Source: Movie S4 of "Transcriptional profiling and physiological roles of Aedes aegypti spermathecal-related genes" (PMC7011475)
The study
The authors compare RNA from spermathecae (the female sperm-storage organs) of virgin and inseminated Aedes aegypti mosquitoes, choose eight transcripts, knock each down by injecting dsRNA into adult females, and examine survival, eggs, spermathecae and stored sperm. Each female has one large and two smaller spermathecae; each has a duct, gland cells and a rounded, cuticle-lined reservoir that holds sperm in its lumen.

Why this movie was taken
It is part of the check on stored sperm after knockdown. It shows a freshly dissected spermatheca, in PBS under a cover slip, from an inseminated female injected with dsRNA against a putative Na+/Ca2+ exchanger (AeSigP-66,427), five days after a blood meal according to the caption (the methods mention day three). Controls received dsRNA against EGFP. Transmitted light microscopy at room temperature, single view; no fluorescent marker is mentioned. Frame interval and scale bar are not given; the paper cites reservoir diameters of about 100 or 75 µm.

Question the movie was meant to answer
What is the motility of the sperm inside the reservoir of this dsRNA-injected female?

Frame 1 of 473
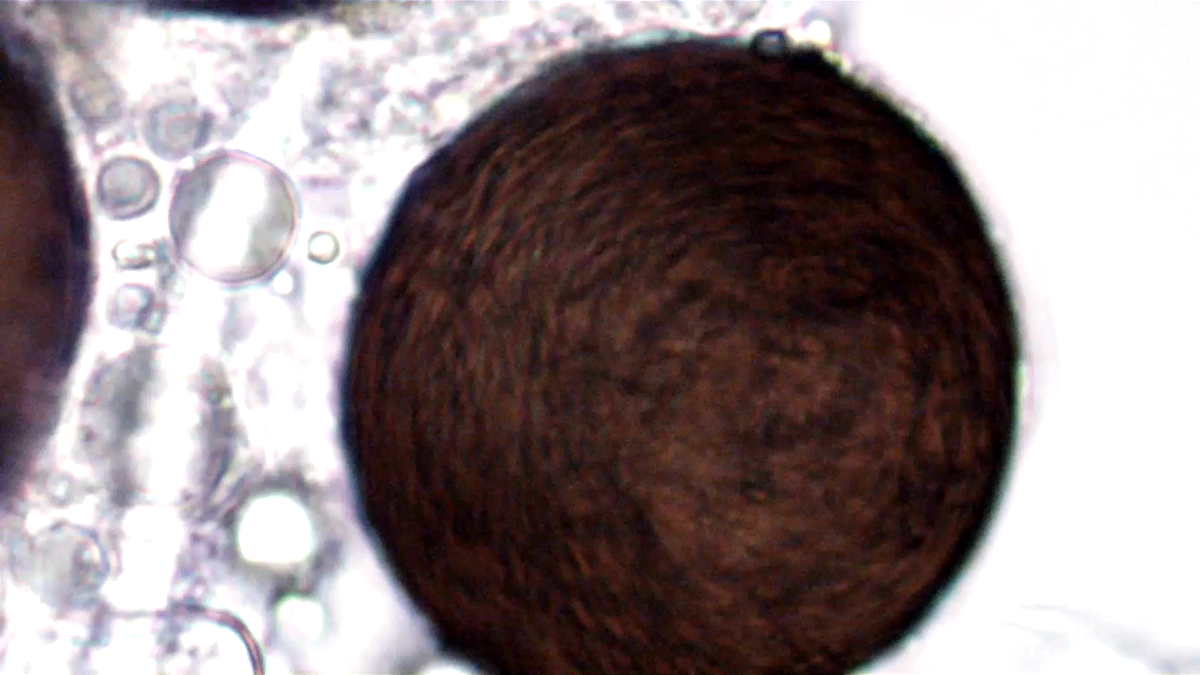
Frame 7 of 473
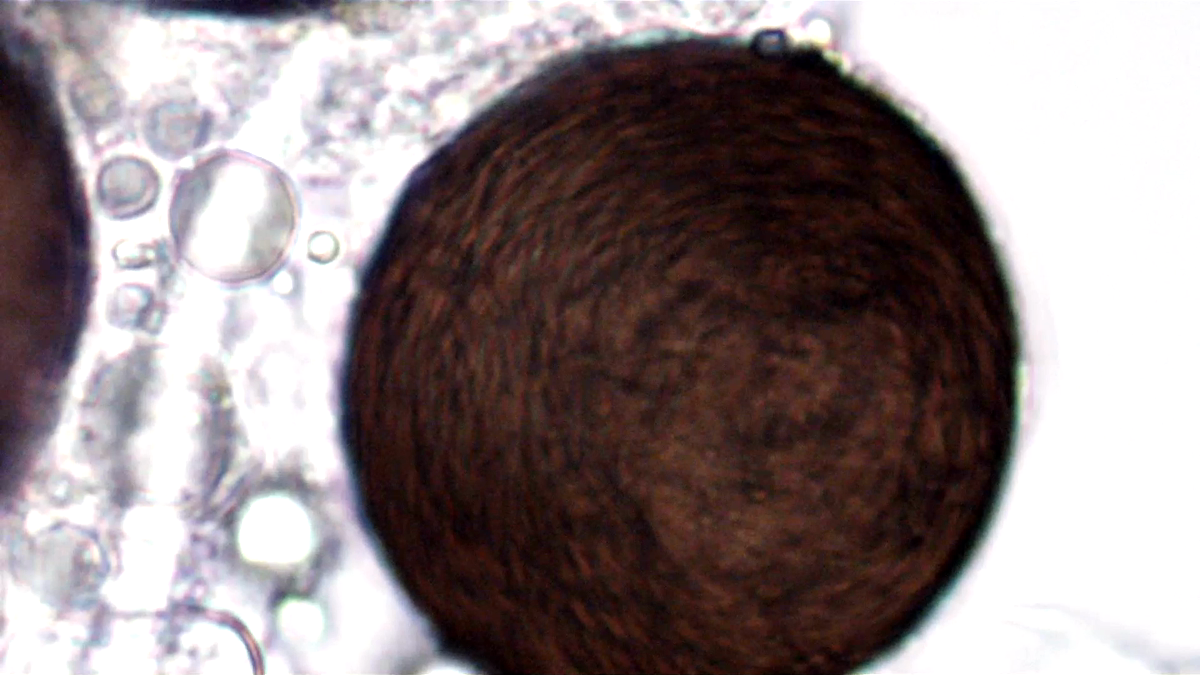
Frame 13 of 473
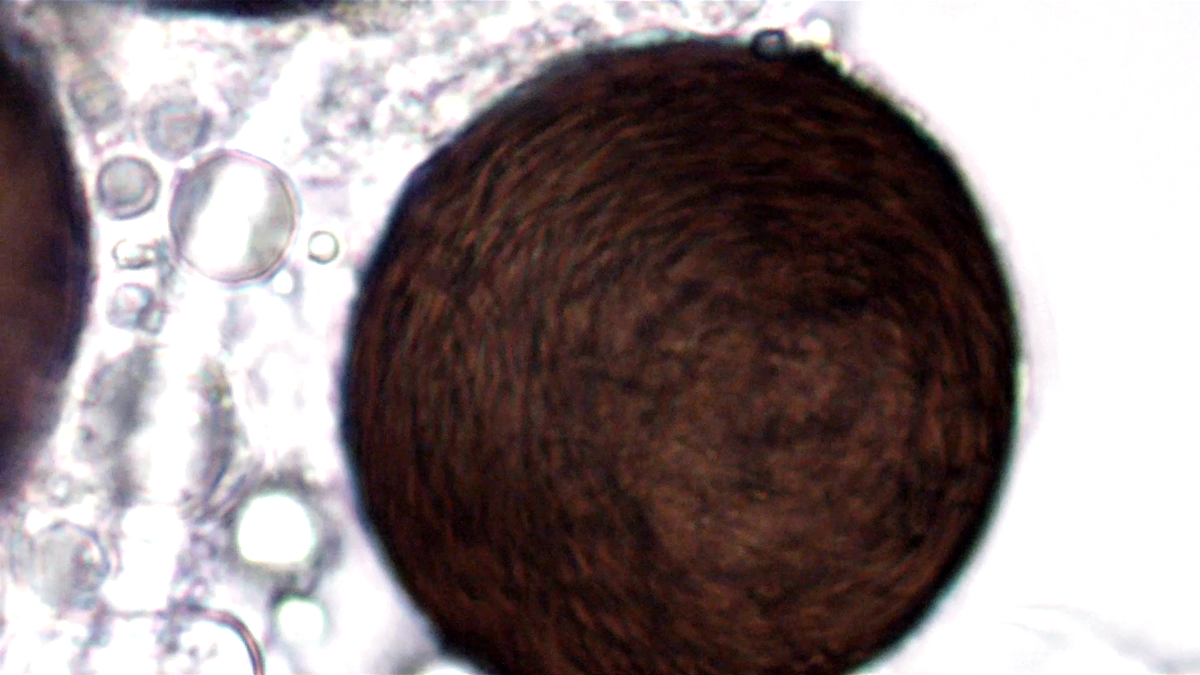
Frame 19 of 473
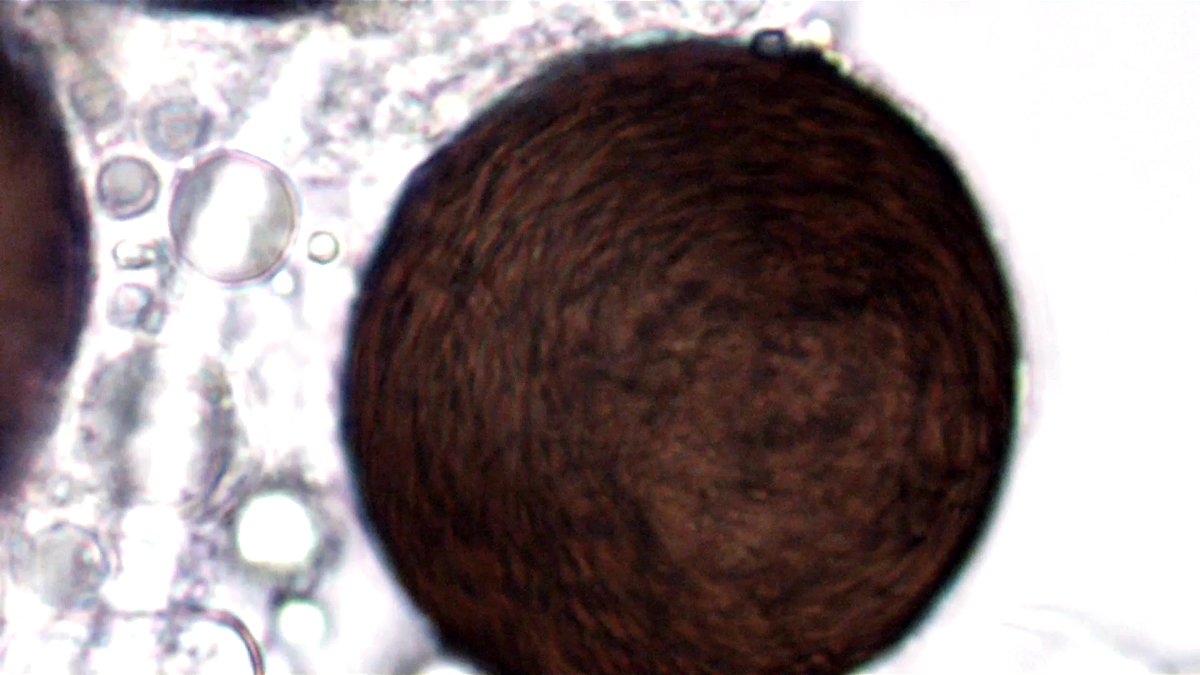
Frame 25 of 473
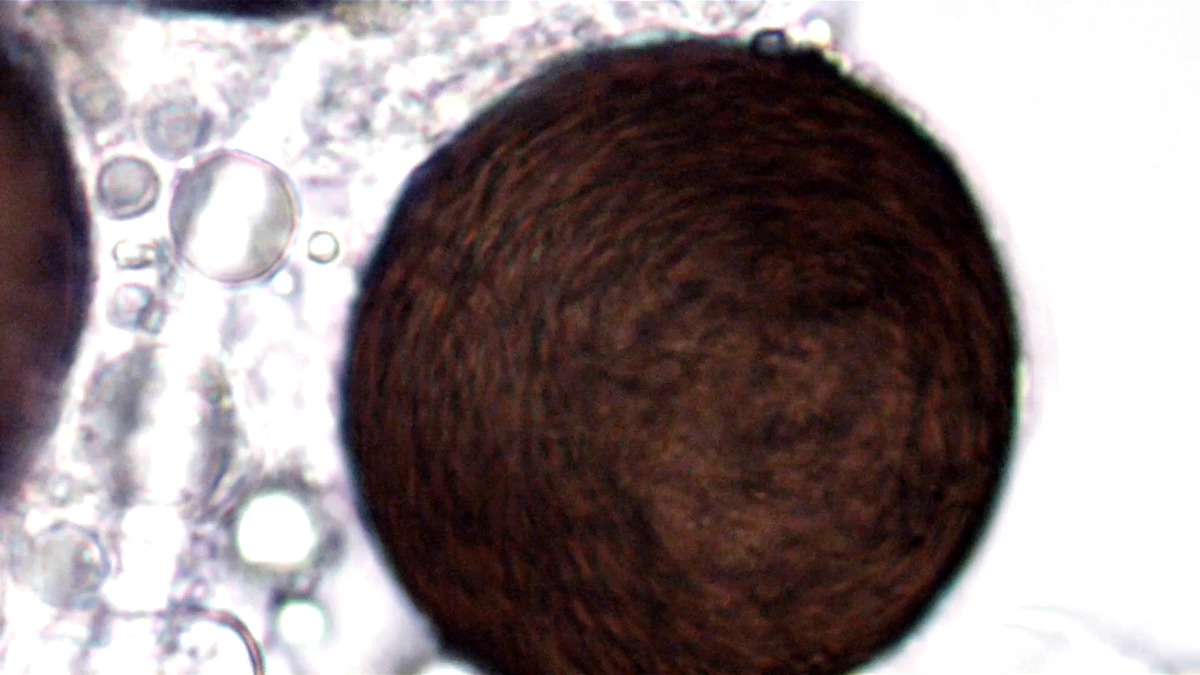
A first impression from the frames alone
A full sperm store that behaves like a solid: no transport and no slow relaxation, although films from the same study suggest such sperm can move once released. Seen: at steady focus the strands keep their positions and courses (frames 1-104 and 153-473), and a level crossed during refocusing shows the same strands when focus returns to it. There is no streaming, and no gradual loosening or drift either. According to the earlier notes, the equally packed EGFP-dsRNA control (Movie S2) redraws its pattern within a few frames, while sperm released from a ruptured reservoir of the same knockdown (Movie S5) move. Inference: this may be a reversible arrest imposed by the lumen (ions, viscosity or a gel-like secretion, low oxygen, pH) rather than death or simple crowding. A putative Na+/Ca2+ exchanger could plausibly affect luminal ions. The control was filmed at a different time after mating, so age, blood-meal state or time since dissection could also explain the difference.

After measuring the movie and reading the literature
Stored mosquito sperm that barely move after knockdown
In one mosquito sperm capsule filmed after gene knockdown, the packed sperm neither stream nor visibly beat, as the authors already report, but with no time-matched control film the cause of the stop cannot be told.

A female yellow fever mosquito keeps sperm for life in a hard round capsule, where they normally move in a dense, beating swirl. This film shows one such capsule after injection of dsRNA against a putative Na+/Ca2+ exchanger. The first reader saw a sperm mass that behaves like a solid and suggested a reversible arrest imposed by the lumen.

What is missing comes first: no control film at the same day, no capsule filmed before and after breaking, and no test of live sperm or luminal fluid. The cause therefore cannot be told.

The stillness is real in this one capsule. In three of three sperm windows, patterns keep a correlation of 0.82-0.92 across 296 frames. The same measurement on one densely packed control capsule at high magnification (Movie S2) falls to 0.06 within four frames. At lower magnification the S2 values level off at 0.55-0.69 or fall slowly to 0.60, probably because of fixed shell marks, so numbers compare only roughly between films. No frames are repeated, and strands crossed during refocusing reappear at r up to 0.90.

One detail is wrong. After about frame 257 the mass shifts smoothly, turning by 4 mrad, about 1.4 pixels, while tissue outside does not turn. A capsule rolling slightly under the cover slip would give this pattern, and parts of the outline turn too, though less. I infer settling; a polar test could not decide.

The knockdown capsule at one day after mating (S3) is mostly still, with slow change and some moving patches; one apparently closed capsule in the day-5 rupture film (S5) is nearly still, its sperm content unverified. Both are folded, so damage is possible. In S5 released threads bend, drift and occasionally flick; vigorous swimming is not obvious, and bubbles drift too. Reversibility rests on the authors' judgement by eye. Age, feeding and time since dissection differ from the control. The authors' time course shows the transcript partly back by day 4 after injection, and one supplementary table gives the gene's number to another protein, while another agrees with the text.

The paper already reports the finding: no motility in S4, recovery on release in S5, sperm alive but unable to swim, an ionic cause. Related arrests are known: early dormancy in Ae. aegypti (PMC6898104) and near-anoxia in ants (PMC9977914). Only the measurement, the tiny shift and the caution about the release film are added. Day-matched EGFP capsules, and one capsule filmed before and after breaking, would settle it.

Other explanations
Probabilities overlap, as causes can combine.
1) Age, blood-meal state or time since dissection instead of knockdown. For: S2 is one day after mating, S4 five days after a blood meal; time since dissection is not given; no day-5 EGFP film. Against: S3 is also reduced at one day; untreated Ae. aegypti sperm regain rapid motility after early storage dormancy (PMC6898104, opened); authors say they scored against dsEGFP, in duplicate. About 35%.
2) Damaged or dead sperm. For: reservoirs in S3 and S5 are folded or collapsed; slow threads in S5. Against: the main reservoir is round; some S5 threads flick. About 25%.
3) Direct exchanger effect on luminal ions. For: the named gene and the authors' in situ signal (text only). Against: Additional file 2 Fig. 2I shows the transcript near zero on day 3 after injection but about 2.2 on day 4, from about 3.9 on day 1; the films are probably later than that, though I did not fix the injection-to-film interval. No ion measurement. Table S5 in Additional file 1 gives ID 66427 to a chitin-binding gene and 212177 to the exchanger, unlike the main text; Table S7 agrees with the main text. About 15%.
4) Crowding alone. Against: S2 looks equally packed and moves strongly (1 reservoir). Below 5%.
5) Undersampled or very small beating hidden by compression. For: compression noise every 8 frames; no frame interval. Against: S2, in the same format, shows motion. About 10%.

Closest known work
Nearest, opened: PMC7011475, the source itself; same movie, same arrest, same recovery claim, same ionic proposal, but scored by eye. Left as new here: only the measurement, the sub-visible 4 mrad shift, and the caution about Movie S5. PMC6898104 (passages opened): Ae. aegypti sperm are dormant for hours after storage, then rapidly motile, tested by cracking spermathecae in saline; same species and release test, but natural and early. PMC9977914 (passages opened): near-anoxia immobilises sperm in ant queen spermathecae; arrest by the lumen with a tested cause, different insect. Seen in search only, not opened: PMC12707635 (Spiroplasma lowers motility of stored sperm in tsetse), PMC3210755 (Drosophila spermathecal secretory cells).

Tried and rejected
Frozen or duplicated frames: rejected. Compression as source of much of the short-lag loss: likely, so I read lags in multiples of 8. Whole-frame drift as source of the interior shift: rejected, outside tissue does not turn. Polar correlation to separate shell from sperm: inconclusive. Sparse S2 reservoir as a control for free sperm: inconclusive, r levels off at 0.69. The first fixed-window script printed nothing and was rerun as; the block-shift part of a check failed and was rerun as a check.

